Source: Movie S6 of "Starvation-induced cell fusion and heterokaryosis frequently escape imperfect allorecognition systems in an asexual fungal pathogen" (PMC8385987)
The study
The authors use live-cell imaging of fluorescently tagged strains of the asexual plant-pathogenic fungus Verticillium dahliae to study fusion between spores and germlings, the fate of fused cells and the behaviour of their nuclei. They also make mutants lacking the autophagy genes atg1 or atg8.

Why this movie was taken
It follows nuclei in a non-apical hyphal compartment of strain Ls.17 H1-mCherry, which has no autophagy gene deleted, as a comparison for the mutants. Red is mCherry-tagged histone H1, which labels nuclei. The grey outlines are probably calcofluor white staining of chitin in cell walls and septa (used in the study, but not stated for this movie). Single panel, widefield epifluorescence. The printed clock runs from 00:00 to 02:30, read as hours:minutes; 16 frames fit the stated 10 min interval. No scale bar is visible in the supplied frames and no scale is given.

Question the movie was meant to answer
How do the number and appearance of nuclei in a non-apical hyphal compartment change, if at all, over time?

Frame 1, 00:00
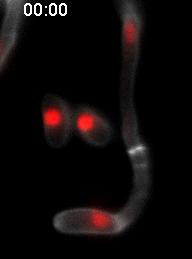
This is a young *Verticillium dahliae* germling: a conidium has sent out a germ tube, and a chitin-rich septum now separates the spore and basal tube from the younger hypha beyond. The basal, non-apical compartment shows one diffuse H1-mCherry mass, lying in the spore body near where the tube emerges; a nucleus lies well beyond the septum. The basal mass carries about twice the total label of that distal nucleus. It could therefore be one nucleus that has replicated and is ready to divide, or two nuclei lying over each other, so the starting number is not settled. In this species hyphal compartments are essentially uninucleate except in dividing tips, and nuclei rarely cross septal pores (PMC7762394), so a second nucleus would more likely come from division inside the compartment than from next door.

A fainter transverse band just on the spore side of the septum may be a second, incipient septum or a wall thickening. Two neighbouring conidia show no germ tubes, and each has one round, bright nucleus. The germling's nuclei are dimmer and more diffuse, probably from less compact chromatin or diluted histone, though focus could contribute.

With the autophagy genes intact, the experiment asks whether basal nuclei persist, divide, or are degraded. At time zero the chromatin is diffuse, with no visible condensation or breakdown.

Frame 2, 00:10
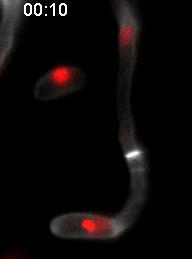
The basal compartment's label has resolved into two bodies in different chromatin states. One is compact, intense and slightly two-lobed; the other is a diffuse mass beside it toward the germ tube. The compartment's total H1-mCherry is unchanged and is split roughly equally between them, so the diffuse mass is too strongly labelled to be a little leaked histone and is probably a nucleus itself.

A nucleus with doubled label at 00:00 may have divided within these ten minutes. In the companion Δatg8 movie a division is completed between two successive 10 min frames, but there both daughters look compact afterwards, unlike this unequal pair. Alternatively, two overlapping nuclei have moved apart or come into view, and one of them is condensed or collapsing. The two lobes could also be chromosomes still condensed in mitosis. The distal nucleus remains diffuse, so the change is confined to this compartment and is not a general brightening.

The septum stains about twice as strongly while the spore wall does not, suggesting further chitin deposition, though focus may contribute. The fainter band has not matured into a second septum. The neighbouring conidia are loose and have shifted, with only one still nearby, so their movement says nothing about fusion.

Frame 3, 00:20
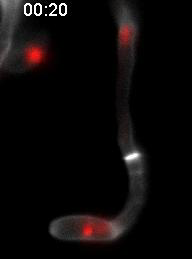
The basal compartment keeps its two unlike bodies: the compact chromatin is now a smaller, single H1-mCherry body, and the diffuse mass still lies beside it toward the germ tube. Total label in the compartment is again unchanged, so the smaller core is not evidence that histone is being lost; a broad glow around it suggests that part of the body lies out of focus.

The diffuse mass is about as loose as the nucleus beyond the septum and is probably an interphase-like nucleus. If a division took place it is already over, and its products differ sharply in compaction. In other filamentous fungi mitosis usually takes only minutes, so a body still condensed after ten more minutes makes ordinary mitosis less likely. It fits a nucleus that is collapsing, perhaps before breakdown, though an arrested mitosis remains possible. No marker here shows vacuoles or autophagosomes, so autophagy cannot be inferred.

The distal nucleus and septum are essentially unchanged, so the chromatin change remains local to the basal compartment.

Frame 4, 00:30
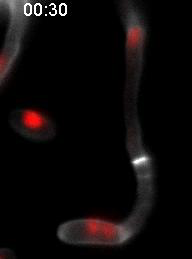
The basal compartment now shows two adjoining masses of nearly equal H1-mCherry content, each close to that of the distal nucleus. The compact body of the last two frames is gone, and a softer mass lies in its place beside the diffuse nucleus near the germ-tube base. Because the total label has not changed, no chromatin-bound histone has been lost from the compartment.

Two explanations remain. The compact body may have decondensed, as daughter nuclei do on leaving mitosis. Or it may have moved out of the focal plane: the septum and spore wall remain sharp, but that does not exclude a small body shifting in depth within the spore. One frame cannot separate these.

Either way the compartment probably contains two nuclei' worth of chromatin, although a single nucleus divided visually by an unlabelled nucleolus remains possible while the masses touch. No new septum has formed between them, and the distal nucleus is essentially unchanged. Whether the softer mass becomes compact again will help decide.

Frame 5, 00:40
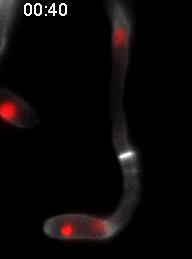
The basal compartment holds two clearly separate H1-mCherry bodies, so it is binucleate in label: the compact body and the diffuse nucleus carry comparable amounts of histone, each roughly a whole nucleus like the distal one. A single nucleus divided visually by a nucleolus is therefore unlikely, and so is a small chromatin fragment. The compact one is small, intense and round and lies deep in the spore, away from the germ tube. The other remains diffuse near the tube base.

This fits two sister nuclei in content, but their states differ. Sisters leaving one mitosis usually decondense together, so a simple division does not explain why only one is compact. That one may be undergoing chromatin collapse before breakdown. Its return to a sharp, compact form also suggests that it softened at 00:30 by leaving focus, without truly decondensing. Renewed condensation for another division is less likely, because its label has not increased.

The compact body has been carried into the spore by cytoplasmic flow, motors or free drift. No septum separates the two bodies. Whether the compact one now shrinks or fades should distinguish degradation from division.

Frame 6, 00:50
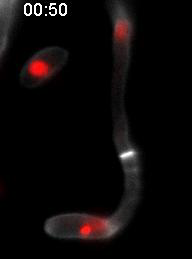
The compact H1-mCherry body is mobile within the spore: over ten minutes it has come back toward the germ tube and now lies against the diffuse nucleus. It remains small, round and intense and has not split, so a second division looks less likely. It also resembles the 00:20 body in form and position, which supports one persistent body that left focus at 00:30.

The move could reflect motor transport or cytoplasmic flow, or a collapsed whole nucleus drifting freely, perhaps inside a vacuole. Ten-minute sampling cannot separate these, and no vacuolar marker is present. Renewed contact does not show nuclear fusion, because the two bodies keep distinct chromatin states.

The diffuse nucleus stays near the tube base. The distal nucleus keeps its distance from the septum within the scatter seen between frames and remains interphase-like. The compartment's total label has not fallen, so the loss of signal needed to support degradation has not occurred.

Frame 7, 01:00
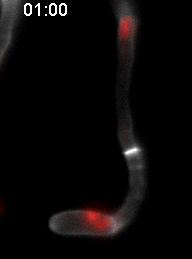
The compact H1-mCherry body has crossed the spore from near one side wall to the other, still pressed against the diffuse nucleus near the tube base. It is now dimmer at its peak and broader, but its total label is about the same, and so is the compartment's. That is what a small body does when it moves out of the focal plane; it argues against histone loss. The pair again resembles the two adjoining masses of 00:30, so repeated switching between sharp and soft fits movement in depth better than repeated rounds of condensation and mitosis. Real chromatin loosening without loss could also soften it.

Cytoplasmic flow, motor transport or tumbling within a vacuole could all drive the movement. The basal compartment still holds two labelled bodies, with no septum between them, so neither division nor clearance is evident over this interval.

The distal nucleus has kept its distance from the septum. The loose neighbouring conidium has left the view, showing that it was not fused to this germling.

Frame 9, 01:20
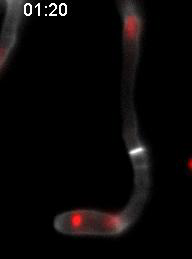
The compact H1-mCherry body is moving around the spore and is neither dividing nor losing its label. It left the diffuse nucleus, travelled along one side wall far into the spore within ten minutes, then moved off the wall into the lumen. It is again small, intense and unsplit, so its softening at 01:00 was probably a focus effect.

The body still carries about a whole nucleus's worth of histone, so it is a compacted nucleus more likely than a chromatin fragment. Excursions that change direction, without settling at a site, fit such a nucleus drifting in fluid, perhaps inside a vacuole, better than directed motor transport; cytoplasmic flow remains possible. A shrunken nucleus inside a vacuole has a precedent in *Aspergillus oryzae* lacking the vacuolar lipase Atg15, where autophagic bodies are not broken down (PMC3004950). The faint haze in the lumen between the two bodies is no stronger than at 00:40, so it is probably out-of-focus light and not newly released histone.

The diffuse nucleus stays at the tube base with its peak and total label unchanged, and the distal nucleus also persists. Clearance has not begun in any of the three.

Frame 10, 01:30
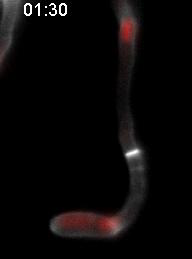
The compact H1-mCherry body has dispersed its label into a large enclosed space, most likely a vacuole. Within ten minutes the intense body disappeared, and a weak, fairly even signal now fills an elongated region through most of the spore lumen. The pool holds about as much label as the lost body did, so histone-mCherry has been released and spread out, not destroyed. The label largely stops short of the spore's far end and is not detectable in the germ tube, so a membrane probably holds it in. Histone freely released into the cytoplasm should spread further.

This fits breakdown of a collapsed nucleus already drifting inside the vacuole: all the compact body's earlier positions lie within the space now filled. In *Aspergillus oryzae*, nuclei enclosed by autophagosomes are delivered to vacuoles and their H2B-mDsRed then disperses throughout them (PMC3004950). Simple defocus is unlikely, because it would blur a round body into a round spot and not fill an elongated, bounded region. Rapid movement during exposure could smear its signal; continued absence would exclude that.

The nucleus at the tube base remains, with its brightness unchanged. The distal nucleus remains intact, so the change is confined to the spore.

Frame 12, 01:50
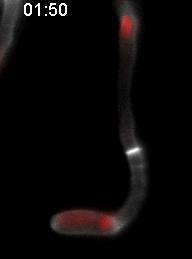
The breakdown of the compact H1-mCherry body now looks lasting. It has not returned in twenty minutes, longer than any earlier disappearance, and its label remains spread through most of the spore lumen. This stability makes temporary defocus or motion blur unlikely and strengthens the dispersal reading at 01:30.

The diffuse pool keeps its outline, still stopping short of the spore's far end and of the germ tube. A slight dip in label, already present at 01:30, separates it from the nucleus at the tube base, as expected if a vacuolar membrane and a little cytoplasm lie between them. The pool shows no fading, so mCherry probably persists after the chromatin is dismantled; the DNA's own fate is not visible.

The remaining basal nucleus is slightly rounder and keeps its label, with no sign of collapse. The compartment has therefore gone from two labelled bodies to one discrete nucleus, without a new septum. Selective nuclear autophagy would fit, but needs a vacuole marker or the mutants to establish. The distal nucleus remains intact.

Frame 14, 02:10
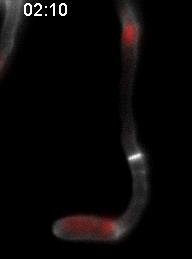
The basal compartment has settled into a stable state: one nucleus at the tube base beside a lasting pool of dispersed H1-mCherry. The compact body has now been absent for forty minutes, and the pool keeps its shape and brightness, still excluded from the spore's far end and from the germ tube. Such sustained confinement supports a membrane-bound space, probably a vacuole. The lack of fading suggests that the mCherry is broken down slowly, if at all, so the remaining glow does not mean intact chromatin persists.

The basal nucleus looks somewhat dimmer at its peak and less sharply separated from the pool by the end. Its total label has hardly changed, however, so a small focus shift against the vacuole is a better reading than histone loss or the start of its own breakdown.

The distal nucleus stays intact and keeps its distance from the septum; the whole germling has simply drifted. No nucleus divides and no new septum forms.

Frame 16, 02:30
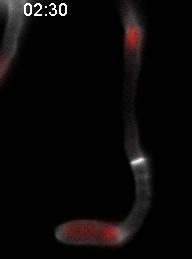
The basal compartment ends the movie with one intact nucleus and the dispersed remains of another, probably held in a vacuole. The nucleus at the tube base softened at 02:20, but by 02:30 it is again round, bright and distinct from the pool, so its dimming was not the start of breakdown. The dispersed H1-mCherry keeps its boundaries and its amount, an hour after dispersal. The compact body has not reappeared in that time, which makes breakdown much likelier than loss of focus.

Losing one nucleus while its neighbour survives in the same cell suggests selective removal, perhaps by nuclear autophagy, which could restore a single nucleus and recycle nutrients. A vacuole marker and the atg1 and atg8 mutants are needed to test that.

The compact body's origin was never resolved. The basal label already equalled about two nuclei at 00:00 and has stayed nearly constant since, so the second nucleus arose either by division of a replicated nucleus in the first ten minutes or before filming began. The distal nucleus remains intact.

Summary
A *Verticillium dahliae* germling keeps its spore and germ-tube base as a non-apical compartment, separated by a chitin-rich septum from a distal nucleus that stays intact throughout. At 00:00 the compartment shows one diffuse H1-mCherry mass with about twice the label of the distal nucleus. From 00:10 that label is shared roughly equally between a compact, intense body and a diffuse nucleus, clearly separate by 00:40. The diffuse nucleus stays at the tube base. The compact one roams the spore until 01:20, going in and out of focus without splitting or losing label. By 01:30 it has dispersed, and its label fills most of the spore lumen, stopping short of the far end and the tube. This pool lasts undiminished to 02:30 beside the surviving nucleus. The simplest reading is that one of two nuclei condensed, was probably taken into a vacuole and was dismantled there. In *Aspergillus oryzae*, whole nuclei enter vacuoles by autophagy and their labelled histone then disperses (PMC3004950). In the companion sGFP-atg8 movie a doomed nucleus becomes Atg8-positive and is dispersed within ten minutes, in a spore whose lumen is largely filled by Atg8-linked, vacuole-like signal. Neither process is marked here.

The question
Largely. The compartment goes from two nuclei' worth of label in two bodies to one discrete nucleus plus a dispersed pool. The two bodies are clearest at 00:40, the compact one is last seen at 01:20, and the pool persists from 01:30 to 02:30. The loss is convincing because the body stays absent for an hour, the pool contains about as much label as the body did, and the neighbouring nucleus is unchanged. The lost body carried about a whole nucleus's label, so it was probably not a fragment. Its origin is unclear: a replicated nucleus may have divided between 00:00 and 00:10, or two nuclei may have overlapped at the start. The companion Δatg8 compartment stays binucleate for hours after a division, which fits a need for autophagy, but this movie alone does not show that autophagy removed the nucleus. It follows one germling, without a vacuole marker, and label amounts are approximate because the brightest frames saturate.

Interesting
1. The compact nucleus moves around the spore for at least 40 minutes (00:40–01:20) before dispersing, and always within the region the pool later fills. It may already be inside a vacuole, so uptake and breakdown would be separate steps. Moderately confident; defocus complicates its path. Test with a vacuolar membrane marker, a nuclear-envelope marker and faster z-stacks.

2. Total H1-mCherry in the compartment stays nearly constant from start to finish, so the label is dispersed, not destroyed. Confinement is fairly secure; a vacuole is probable. In yeast, a pH-stable red nuclear reporter likewise gives diffuse vacuolar fluorescence (PMC3386919). Red signal could therefore outlast the DNA. Test with DNA staining and immunoblots for free mCherry; a GFP-histone would not settle it, because EGFP also resists vacuolar proteases (PMC11335778).

3. One nucleus is lost while an equally labelled one survives in shared cytoplasm, and the distal nucleus neither divides nor visibly changes. If they were sisters, age or genotype could not explain the choice; position, damage or chance might. In *V. dahliae* fusion cells, too, one nucleus is degraded while its partner survives, probably to restore nuclear number (PMC8139932). The asymmetry is clear, its cause speculative. Test by photoconverting one nucleus's histone to trace its history, and by laser-damaging single nuclei.

